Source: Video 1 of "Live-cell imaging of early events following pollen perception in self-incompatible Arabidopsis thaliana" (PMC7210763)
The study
The authors made self-incompatible Arabidopsis thaliana lines using the Arabidopsis lyrata S14 receptor (SRK14, in the stigma) and its pollen ligand (SCR14), and film the first half hour or so after pollen lands on the stigma.

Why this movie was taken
It shows the semi-in vivo assay, in which a cut pistil stands in agar and its stigma receives two kinds of pollen. Stigma papilla cells (Col-0/SRK14) express LifeAct-Venus, labelling actin (green). Incompatible pollen (C24/SCR14, RFP, red) was deposited first, mainly on the left; compatible pollen (C24, TURQUOISE, blue) immediately after, mainly on the right. Each frame is a confocal Z-projection, one every 2 min; the printed clock, 2 to 28 min, is time after pollen deposition. Scale bar probably 50 µm (from the matching figure; the movie legend is cut off).

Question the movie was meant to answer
How does each kind of pollen behave over time on the same stigma under the same conditions?

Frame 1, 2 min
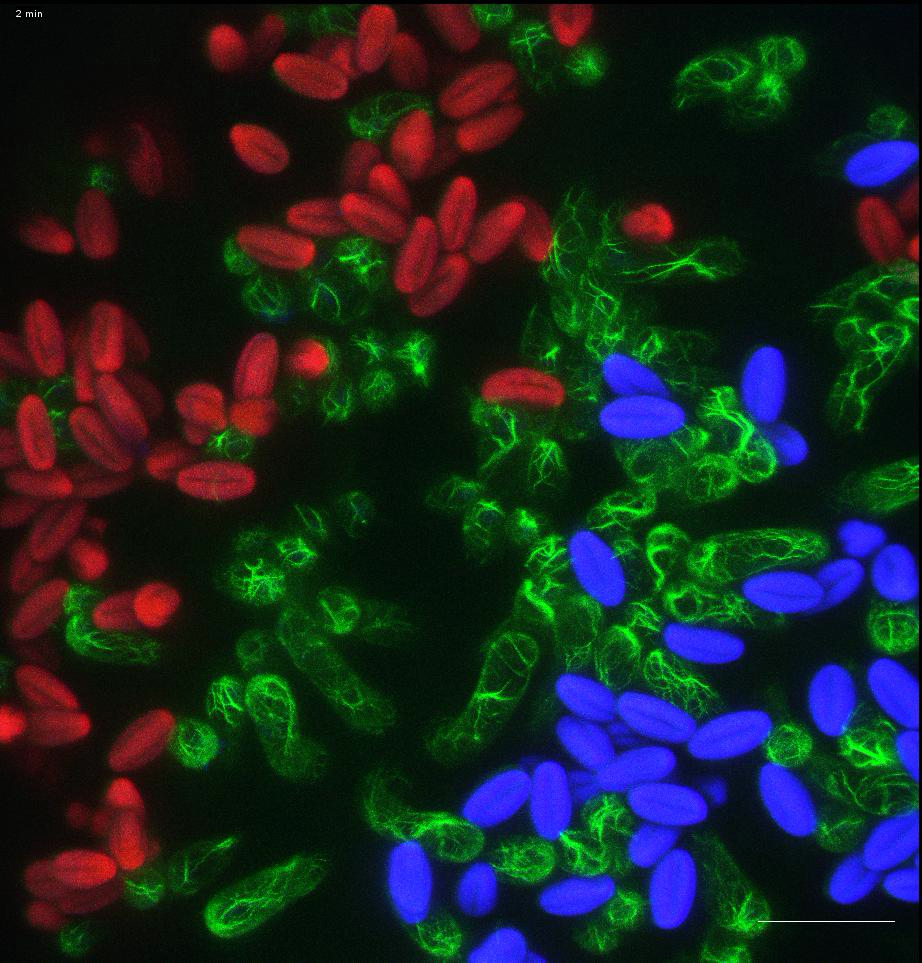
A dry stigma is deciding which pollen to supply with water. Its surface is made of papilla cells, each a single elongated cell, and LifeAct-Venus shows living papillae with a web of fine cortical actin filaments and thicker cables, the tracks that normally carry secretory traffic and organelles. Pollen arrives desiccated and dormant. In Brassicaceae generally, an accepted grain draws water from the papilla beneath it, swells from an ellipsoid towards a sphere, then germinates a tube that penetrates the papilla wall. Here every papilla carries SRK14, so the RFP grains bearing SCR14 should activate this receptor kinase and be refused water, while the TURQUOISE grains, lacking that ligand, should be accepted. Sharing one pistil controls for humidity and stigma age.

At 2 min neither outcome is visible. Both kinds of grain are mostly narrow ellipsoids, many with a lengthwise furrow, the infolded aperture of a dry grain; the few round outlines are probably grains seen end-on. No tubes have emerged, and no consistent actin focusing appears at contact sites. Recognition may already be under way, since receptor binding would not show here. Some grains rest on other grains, so poor papilla contact could also delay hydration.

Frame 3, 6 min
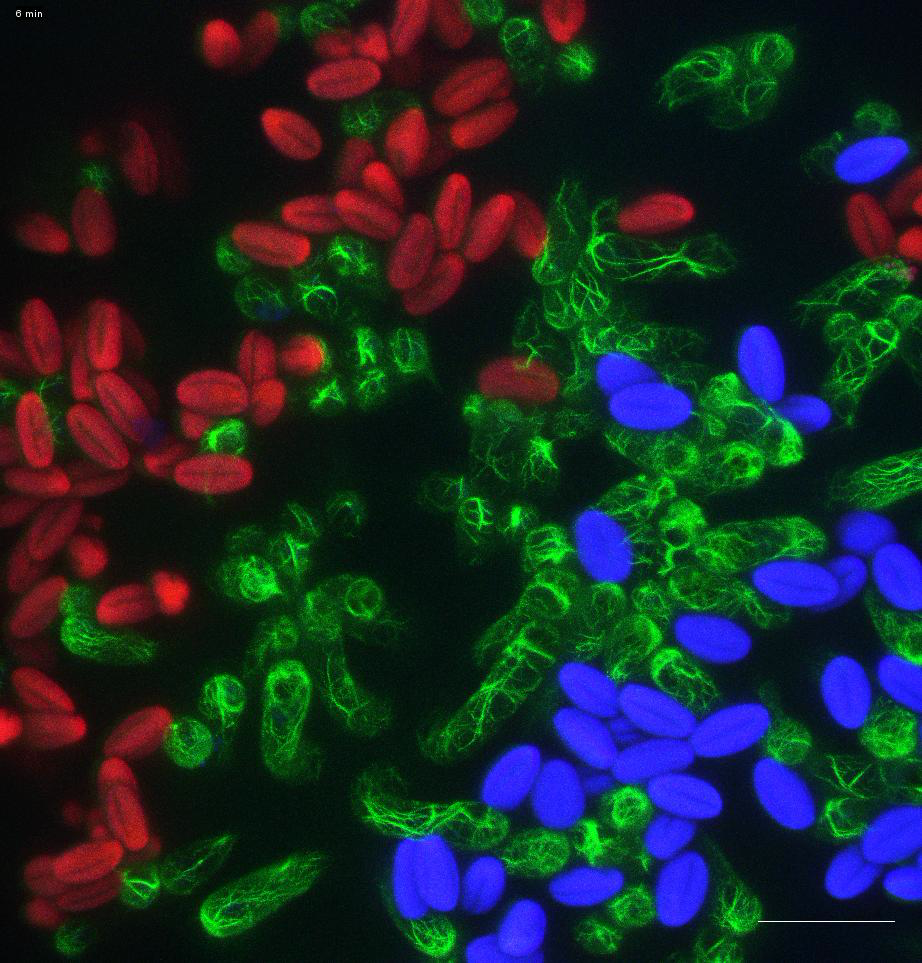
Papillae have begun to release water to the compatible pollen. Several TURQUOISE grains have swollen in width more than in length and their furrows are fading, clearest in the grain lying across the central papillae and the lone one just beyond them. The median length-to-width ratio of separable TURQUOISE grains has already dropped from about 1.75 to 1.5. Water entering a dry grain restores turgor and pushes the infolded aperture outward, so the grain rounds up. Uptake is uneven: many grains in the dense cluster are still narrow and furrowed, probably because contact with a papilla is poorer there.

Most RFP grains remain narrow and furrowed, with a ratio near 2, as expected if SRK14 activation is blocking water delivery, perhaps by halting secretion at the contact site. One RFP grain, on the central papillae, is an exception: it has widened from about 13 to 16 µm while shortening slightly and dimming, so it is probably taking up water too. Another turned from a round outline to a furrowed ellipsoid, supporting the end-on reading.

Actin cables rearrange in papillae near both pollen types, showing an active cytoskeleton but no clear compatibility-specific response. No tubes are visible.

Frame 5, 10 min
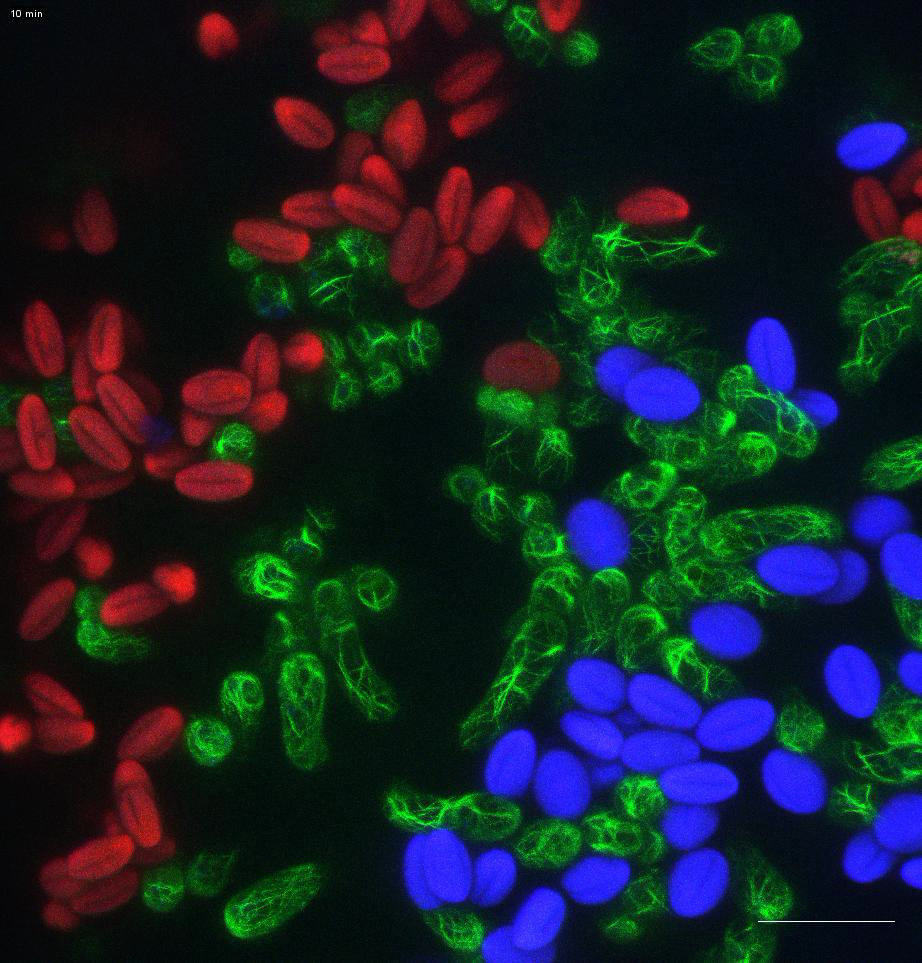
Hydration is now separating the two pollen types. Papillae keep supplying water to the compatible grains, and those on the central papillae have become broad ovals with faint or absent furrows, gaining width while length shortens slightly, as turgor unfolds the aperture. The median length-to-width ratio of separable TURQUOISE grains is now about 1.35. At the edge of the dense TURQUOISE cluster two grains have rounded markedly while neighbours stay slender and furrowed, so each grain seems to hydrate on its own schedule, probably set by its own papilla contact.

Nearly all RFP grains keep their dry, furrowed shape, with a ratio still near 2, consistent with SRK14 blocking water release. The dim RFP grain on the central papillae remains the exception: it has broadened steadily to nearly 19 µm and lost its furrow, which points to water uptake through leaky rejection. It has also dimmed far more than its RFP neighbours, as dilution of a fixed amount of RFP would do. The papilla beside it shows brighter, more diffuse LifeAct-Venus, possibly local actin accumulation, although a papilla tip rising into view could look similar. No tubes are visible.

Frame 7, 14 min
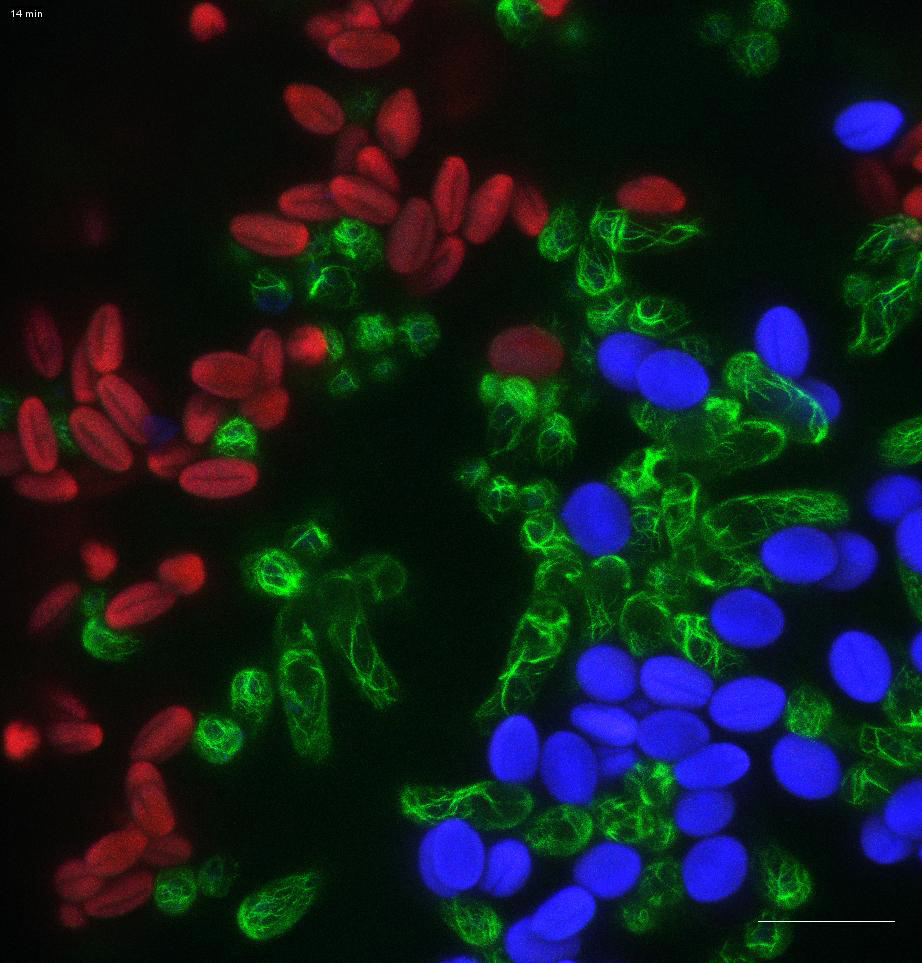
Papillae are now hydrating compatible pollen that had lagged behind. Several TURQUOISE grains within the dense cluster have broadened and their furrows are fading as turgor unfolds the aperture. Two slender grains remain among them, fitting the earlier idea that hydration depends on local papilla contact. The grains already swollen on the central papillae change little, so their fast phase of water uptake is over, while a distant TURQUOISE grain with no clearly visible papilla contact widens slowly and keeps its furrow.

Most RFP grains stay narrow and furrowed, so the block probably imposed by SRK14 signalling is still holding. The exceptional dim RFP grain is still rounding up, but more slowly: its length-to-width ratio falls only from about 1.6 to 1.45, so water is still entering at a reduced rate. The bright LifeAct-Venus beside it now resolves into several rounded papilla tips, weakening the earlier suggestion of local actin accumulation.

Actin cables keep rearranging, but contact sites show no consistent focusing, and no pollen tubes are visible.

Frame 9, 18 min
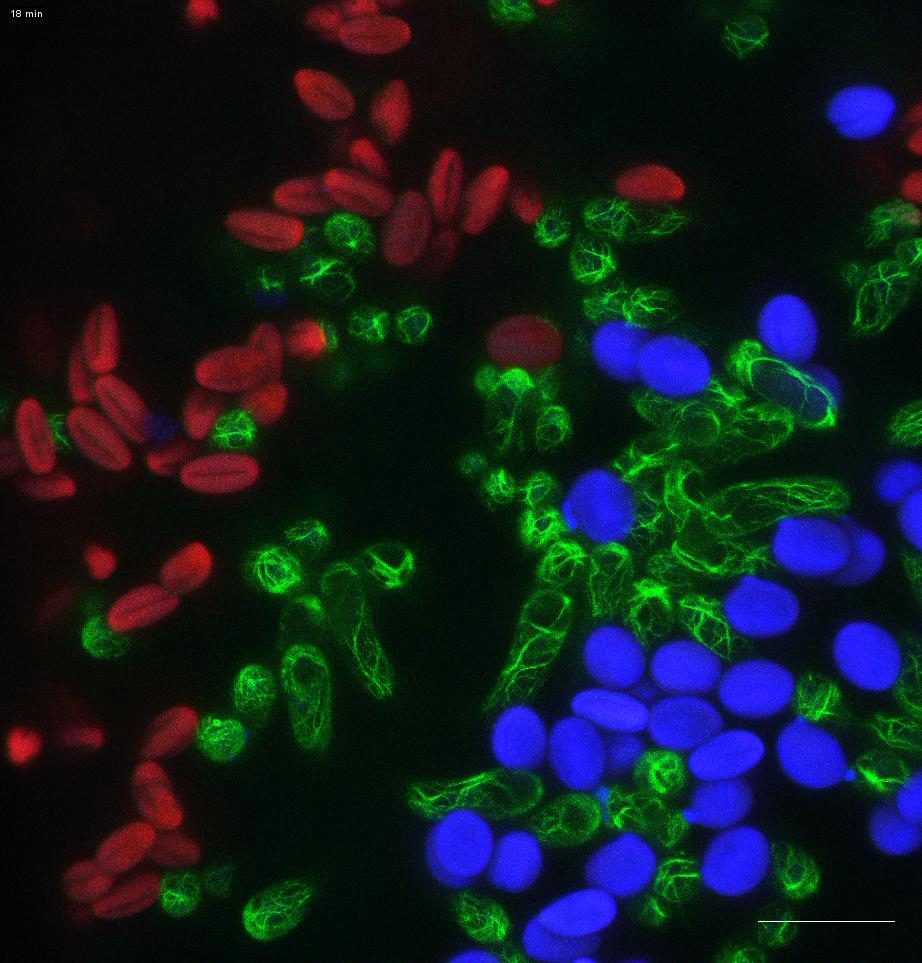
Compatible pollen has moved from hydration to germination. Small TURQUOISE-filled bulges now break the smooth outlines of several swollen grains, including the one on the central papillae and others around the dense cluster. Some point toward neighbouring papillae, and the grain beside the right-hand papilla has two, one facing each of two papillae. A thin TURQUOISE projection among the papillae probably belongs to a partly hidden grain. The first bulges appeared at about 16 min and became clearer or more numerous by 18 min. Turgor is probably pushing cytoplasm through a weakened part of the grain wall, which in Arabidopsis need not be an aperture (PMC5965098), while secretory vesicles deliver new tube wall and membrane. Penetration of the papilla wall cannot be confirmed. At least two slender TURQUOISE cluster grains have not swollen, so germination is also asynchronous.

RFP grains remain mostly narrow and furrowed, with no bulges. The broad, dim one is still swelling slowly and has reached a length-to-width ratio of about 1.4, the value that compatible grains have to pass below before germinating (PMC7210762), but it has no bulge. Actin brightens at some papilla tips, including one away from visible pollen contact, so a compatibility-specific response remains unclear.

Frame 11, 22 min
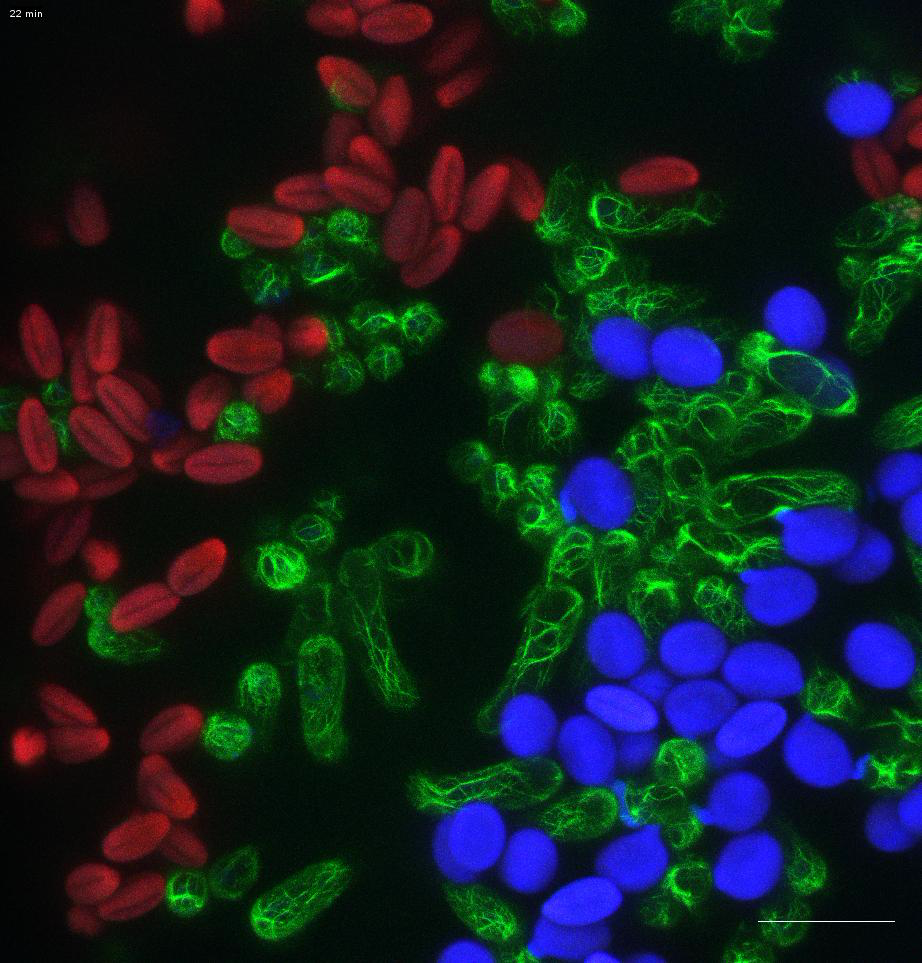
Compatible pollen is now turning its germination bulges into short tubes directed at papillae. The TURQUOISE-filled outgrowth of the grain beside the right-hand papilla has lengthened and meets it, while that grain's second bulge has not grown out. The two grains above the dense cluster have gone from blunt corners to pointed protrusions. The partly hidden tube has elongated and bends along a papilla. Turgor is probably driving this growth, with exocytosis concentrated at each tip. Contact is clear, but wall penetration is not.

One papilla now responds locally: where the upper of those two protrusions touches it, LifeAct-Venus has built up within 4 min from an ordinary cortical line to a patch among the brightest actin in the field. Grain bodies barely show in the Venus channel, so this is papilla actin rather than pollen signal. Similarly bright patches occur elsewhere, so brightness alone is not diagnostic.

The distant TURQUOISE grain is now plump, and a papilla has come into view beside it, so its earlier apparent lack of contact was probably a matter of focal depth. Slender grains in the cluster remain unswollen.

RFP grains, including others brought into view by the same depth shift, remain furrowed and tubeless. The dim, broad one has changed little since 18 min and has no tube.

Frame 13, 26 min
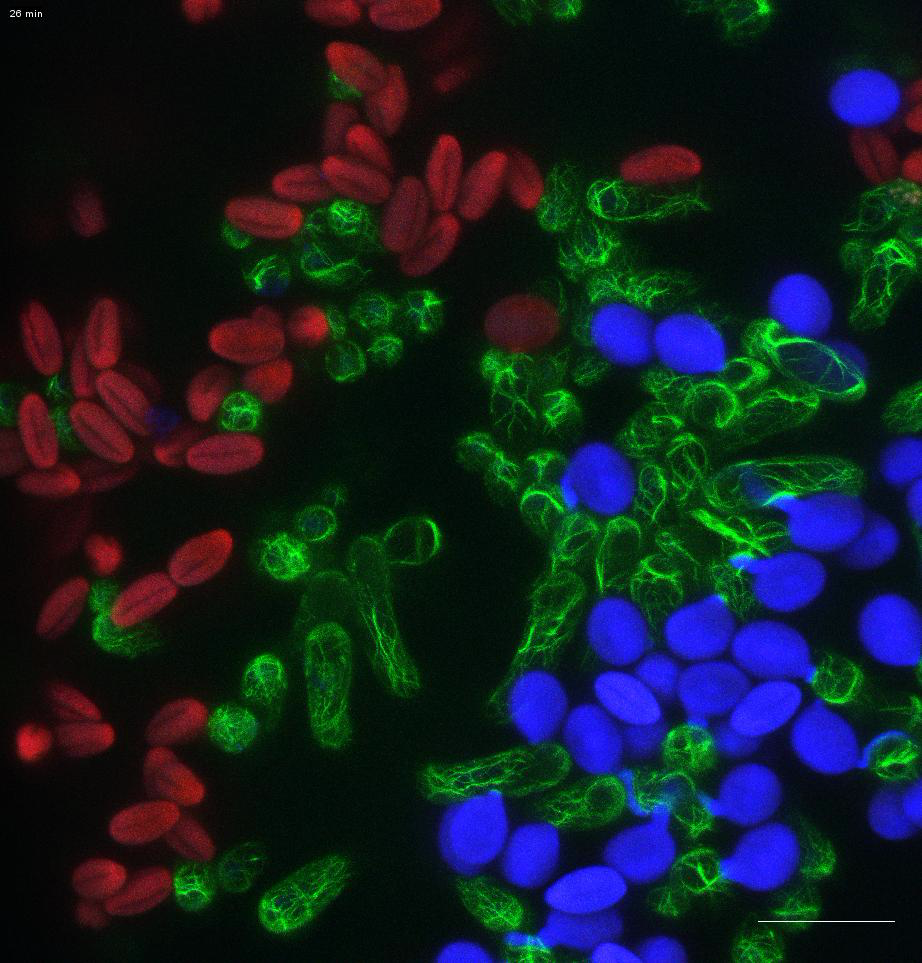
Compatible pollen is now invading the stigma surface, with established tubes elongating along papillae while later grains germinate. The TURQUOISE tube at the right-hand papilla has grown from a short stub to an arc hugging the papilla tip, gaining roughly 15 µm in 4 min if the bar is 50 µm. This close tracking of the papilla's curve would fit growth between the layers of its wall, as known in Arabidopsis (PMC7462616), but a Z-projection cannot exclude growth over the surface. At the papilla above the cluster, faint TURQUOISE absent at 24 min now reaches about 15 µm from the tube tip inside the papilla's outline, probably the same tube continuing along the papilla, blurred by depth.

The actin patch at that tube's contact has widened into a crescent, among the brightest LifeAct-Venus in the field, and a second patch sits at the neighbouring tube's tip. Papillae thus focus actin at some entry sites, perhaps to direct secretion or resist the tube's push.

Several cluster grains have put out new points, mostly toward neighbouring papillae, which may supply local water or guidance cues. Two slender cluster grains lag without tubes.

RFP grains remain furrowed and tubeless apart from the broad, dim one, which has no furrow or tube but has swollen further, to a ratio of about 1.3. The bright LifeAct-Venus beside it has thinned into separate cables.

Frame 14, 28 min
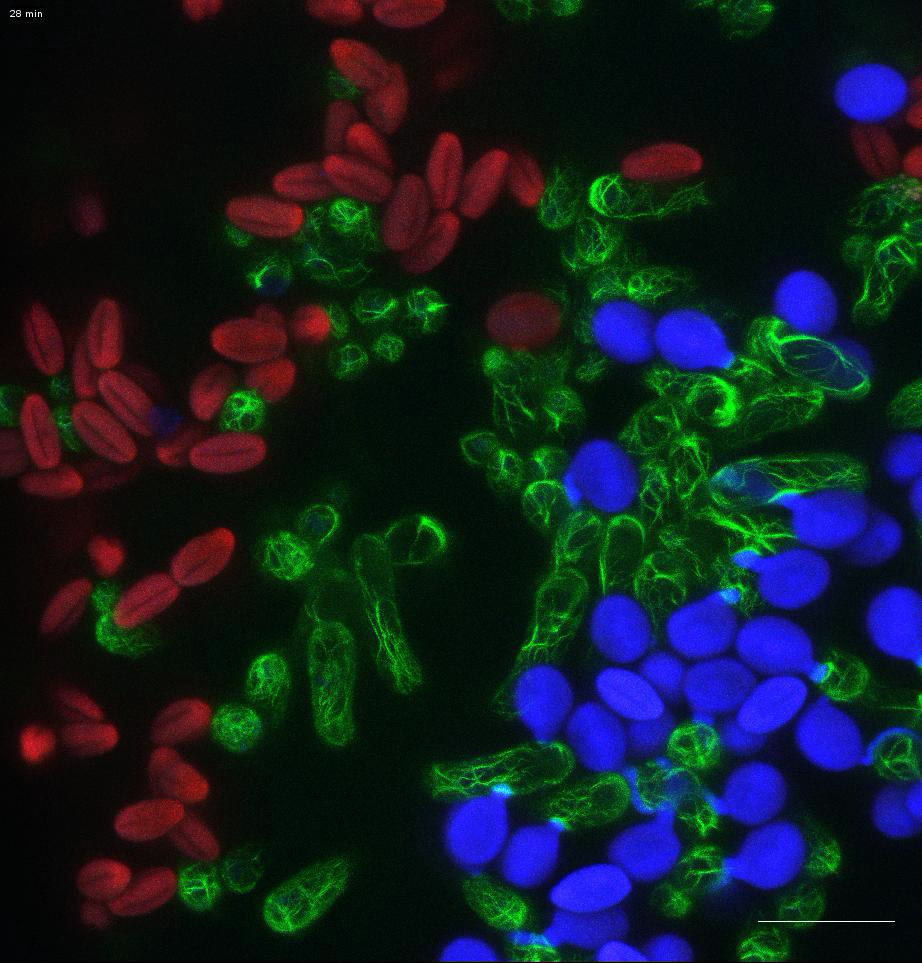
Compatible pollen is still converting water-driven swelling into invasion, and germination is spreading to grains that lagged. The two TURQUOISE grains below the dense cluster now press distinct tips against papillae, while an upper central grain has sharpened a blunt corner into a short tube and a cluster-edge grain has extended toward its neighbour. The fastest visible advance is inside the papilla above the cluster, where the faint TURQUOISE front now reaches about 23 µm from the contact. It is broader than a tube, so depth blur, or cytoplasm released by a burst tip, could contribute. Similar faint TURQUOISE has spread among the papillae below the cluster. The tube hugging the right-hand papilla runs out of view, so its growth can no longer be judged.

LifeAct-Venus caps several short tips where they meet papillae, adding to the actin focusing already seen at the longer tubes; secretion and wall loosening there may assist entry. Actin also brightens beside an RFP grain and away from tubes, so focusing is clearest by its position at the tip.

RFP grains remain tubeless and mostly furrowed. The broad, dim one is now as round as many compatible grains yet has no tube. Because compatible grains germinate on the same pistil, general stigma failure cannot explain the rejection, which fits a local, SRK14-dependent block. Two TURQUOISE cluster grains and one below them remain slender, so compatibility alone does not ensure prompt hydration.

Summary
Papilla cells control whether dry pollen receives water, and on this pistil they supplied it mainly to compatible grains. At 2 min, grains of both types were mostly narrow and furrowed. Separable TURQUOISE grains then rounded up, their median length-to-width ratio falling from about 1.75 to 1.5 at 6 min and 1.35 at 10 min, as turgor unfolded their furrows. Tube bulges appeared at about 16–18 min, met papillae at 22 min and lengthened or multiplied by 28 min. One tube curved around a papilla tip and faint TURQUOISE spread inside another papilla's outline, but wall penetration could not be confirmed.

Nearly all RFP grains stayed furrowed, with a ratio near 2, and none visibly germinated. This fits SCR14 activating SRK14 and locally blocking water delivery, probably by restraining secretion, although neither signalling nor secretion was imaged. One RFP grain swelled throughout, quickly to 10 min and then slowly, without a tube. LifeAct-Venus showed actin cables rearranging throughout. From 20–22 min actin built up where some compatible tube tips touched papillae, as described for compatible pollinations in Arabidopsis and Brassica (PMC7210762). Actin also brightened elsewhere, so brightness alone did not mark compatibility.

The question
The movie answers this clearly for visible behaviour. On one stigma, compatible pollen hydrated from about 4–6 min (clear at 10 min), germinated from 16–18 min and grew tubes by 22–28 min, while incompatible pollen mostly stayed dry and tubeless. The 2, 10, 18 and 28 min frames show the divergence. Three slender compatible grains at 28 min and one swollen incompatible grain show variation within each type.

The cause is answered only partly. The two pollen types also differ in fluorophore, deposition order and position, some papilla contacts are hidden, and this movie includes no SRK14-free stigma. A companion movie at high humidity shows an RFP grain that is swollen and puts out a short outgrowth, so such pollen can be viable. Later escape from rejection also remains possible.

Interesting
First, one dim RFP grain widened from about 13 to 21 µm and became as round as compatible grains, yet never germinated. Its estimated volume roughly doubled while its brightness more than halved, as dilution would predict. It passed the ratio of 1.4 that compatible grains pass before germinating (PMC7210762) at about 18 min, so it may simply be late, or incompatibility may act again after hydration; incompatible tubes are known to stop at the papilla wall (PMC7210762). Confidence is high for the swelling, low for a second checkpoint. Longer movies, viability dyes and SRK14-free stigmas would test this.

Second, two compatible cluster grains and one just below them remained slender at 28 min while neighbours germinated. Poor papilla contact is likely, but low viability is possible; confidence is moderate. Measuring contact area in 3D stacks, or placing single grains on papillae, would separate these.

Third, many tubes emerged facing a papilla, and one grain bulged toward two papillae at once, though only one bulge grew out. Arabidopsis tubes often break through the exine rather than leave by an aperture (PMC5965098), so a papilla cue may set the exit site. Confidence is moderate for the orientation, low for the mechanism. Exine staining with 3D imaging, or comparison with germination in vitro, would test this.

